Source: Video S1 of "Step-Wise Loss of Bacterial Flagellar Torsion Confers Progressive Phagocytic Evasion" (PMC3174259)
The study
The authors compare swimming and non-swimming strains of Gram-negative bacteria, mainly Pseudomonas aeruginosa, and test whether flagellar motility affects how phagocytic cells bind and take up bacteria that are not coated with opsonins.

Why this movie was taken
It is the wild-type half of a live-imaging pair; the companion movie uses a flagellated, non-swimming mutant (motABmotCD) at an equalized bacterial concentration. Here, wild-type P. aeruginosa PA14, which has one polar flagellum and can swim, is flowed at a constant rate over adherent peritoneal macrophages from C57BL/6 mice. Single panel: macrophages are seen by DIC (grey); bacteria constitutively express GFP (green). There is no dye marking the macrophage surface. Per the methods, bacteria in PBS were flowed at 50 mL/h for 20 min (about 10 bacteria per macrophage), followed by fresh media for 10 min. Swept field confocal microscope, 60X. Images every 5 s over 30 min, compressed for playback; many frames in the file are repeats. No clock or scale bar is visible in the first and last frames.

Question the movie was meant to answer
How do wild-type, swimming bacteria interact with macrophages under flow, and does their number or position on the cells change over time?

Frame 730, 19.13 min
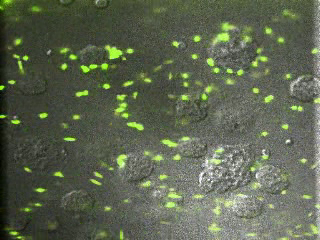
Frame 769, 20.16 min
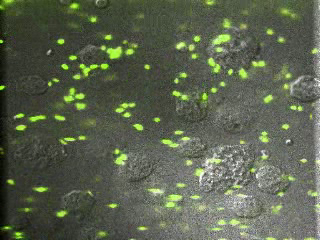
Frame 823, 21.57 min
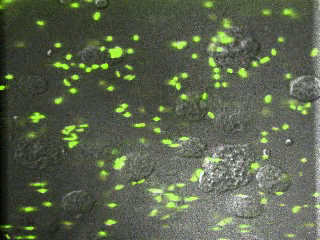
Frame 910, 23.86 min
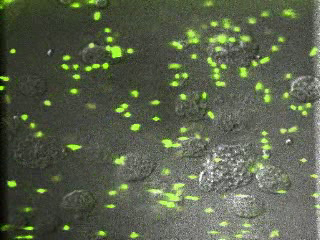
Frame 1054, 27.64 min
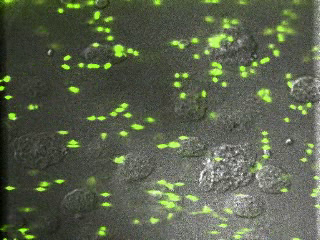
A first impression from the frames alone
Bacteria stop exchanging and the held population nearly doubles just as the bacterial supply should end. Frames: new signals fall from 55-60 to about 20 per half minute between 19 and 22.5 min, while signals held for a minute or more rise from about 40 to about 80, mostly off the macrophages. Losing supply explains fewer arrivals but not a rise in held cells. The companion non-swimming mutant also gains held signals after about 22 min, so the trigger may not need swimming. Inference: slower flow during the changeover, or a switch from PBS to medium (ions, nutrients, serum or protein if present), may move bacteria from loose to firm attachment. If so, the final count partly reports the wash step and not macrophage recognition.

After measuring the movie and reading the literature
More bacteria stay put around the fluid change
In one movie of swimming bacteria flowing over mouse macrophages, the number staying in place for a minute or more roughly doubled around the switch from bacterial suspension to fresh medium, with no preference for visible macrophages, and one movie of a non-swimming mutant showed a smaller, later gain.

The cause cannot be tested with these files: both movies include the fluid change, neither is cell-free, and no switch time is logged. One movie per strain was counted.

Most wild-type Pseudomonas visiting the surface leave within a minute. Until 16 min about 44-47 per image stay longer. The number is 54 by 16-18.5 min, 75 at 19.3-20.5, 94 at 20.5-22.5 and 116 at the end, while new spots fall from 93 to 30 per image. Falling supply alone would not do this, because the share of new spots that become held rises from 34/933 to 36/294 and then 55/393. Recent arrivals leave less often; bacteria already held for ten images leave at the same rate as before. The first reader's counts are therefore right, but exchange does not stop, and there is no sign of old attachments becoming firmer.

Injected fixed spots are recovered almost equally at all times, a measure without tracking doubles as well, and bacteria present throughout keep their brightness in the wild-type movie.

Both movies show a drop in background brightness that probably marks new fluid, at 19.0-20.4 min and at 19.9 min. The wild-type jump lies beside it; the mutant's gain, from 2 held to 17, follows by 1.5 min or more. Against a strict link, the wild-type breakpoint ranges from 18.4 to 19.3 min with the fitting window, and a slow rise came first. I therefore give the changeover 60% and gradual maturation 22%.

Position does not point to macrophages. Wild-type holds lie on visible cells at chance frequency both before (55/198) and after (51/211); mutant holds avoid them (1/32). On-cell holds rise too, so 'off-cell' only reflects free area. Thin cell margins would be missed.

Flow and medium remain unseparated. Non-swimming bacteria drift ever more slowly and not detectably after 20 min, and are not washed away, which suggests weak near-wall flow. But the drift faded long before the mutant gained, and a published shear-reduction test found no significant density gain for PAO1.

Figure 6 shows 15 and 30 min 'under constant flow' and does not mark the change. Effects of shear, motility and settling on attachment are known, so this is a further case of a known kind. Practically, the 30-min image is not a pure readout of binding to macrophages under constant conditions. The strain contrast stands: wild type holds 47 against the mutant's 2 before the change, and static assays agree.

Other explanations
1. Gradual maturation of surface or bacteria, coinciding with ~20 min (about 22%). For: wild-type holds already rise 44 to 54 and conversion 2.1% to 3.6% between 11 and 18.5 min; breakpoint can fall before 18.5 min. Against: conversion jumps from 36/1000 to 122/1000 within ~1 min beside the optical step; mutant flat at 2 until 20.5 min.
2. Macrophage recognition (about 7%). For: Fig 6 arrows and text; on-cell holds also rise (16 to 25); thin lamellae may be invisible. Against: wild-type on-cell share is at chance before and after; mutant 1/32 new holds on cells, below the shifted-mask null (0.062-0.344), and 0/17 at 28 min.
3. Fewer collisions once free swimmers decline (about 4%). For: conversion rises as free spots fall. Against: the mutant gains while its arrivals rise.
4. Tracking crowding artefact (about 3%): injection loses at most 2.6 of 40; tracking-free measure doubles.
5. Focus, display or repeated frames (about 2%): constant brightness of spanning tracks (29 in S1; only 1 in S2, so untested there); repeats removed.
6. Remaining causes not listed, about 2%. Loss of wild-type swimming in the medium is part of the medium option; untestable at ~14 s sampling.

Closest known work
Nearest, opened: PMC13028879: bacteria on glass while shear falls 30-15-7 per s. Same: surface numbers followed across a shear reduction, P. aeruginosa PAO1 included. Result there: PAO1 moderate recovery index, one replicate near 1, no significant change in density in the 7 per s comparison. Differs: no macrophages, no medium change, no motility mutant. It does not strongly support a flow cause.
PMC12802323 (opened): P. aeruginosa at 800 per s; rotation raises arrival (~70% fewer arrivals in motAB motCD) and speeds departure. Same arrival/dwell split and mutant type; no fluid change.
PMC12846803 (opened): theory, swimmer adhesion peaks at intermediate shear.
PMC10383686 (opened): E. coli sedimentation and wash-out by shear; like possible mutant settling.
PMC12285247 (opened): motility raises P. aeruginosa wall attachment; shear stress controls it.
PMC5309194, PMC4133339 (abstracts in search only): ionic strength alters attachment.
PMC3174259 (opened): source.
Left as new: only that in this published movie pair holds rise around the changeover, without preference for visible cells, in both strains.

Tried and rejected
Fixed 9-frame grid caught duplicates at 17-20 and 26-29 min and gave zigzag counts; plateau sampling still kept a few, which diluted its hazards; replaced by unique images. Single breakpoint fit proved window-dependent. Comparing on-cell share with area alone replaced by a shifted-mask null, which removed any claim of off-cell preference in wild type. Spot length and orientation as a flow streak: held spots are elongated the same way, so uninformative. Wild-type drift: too noisy because of swimming. Texture-based cell segmentation failed; cell ellipses drawn by hand.

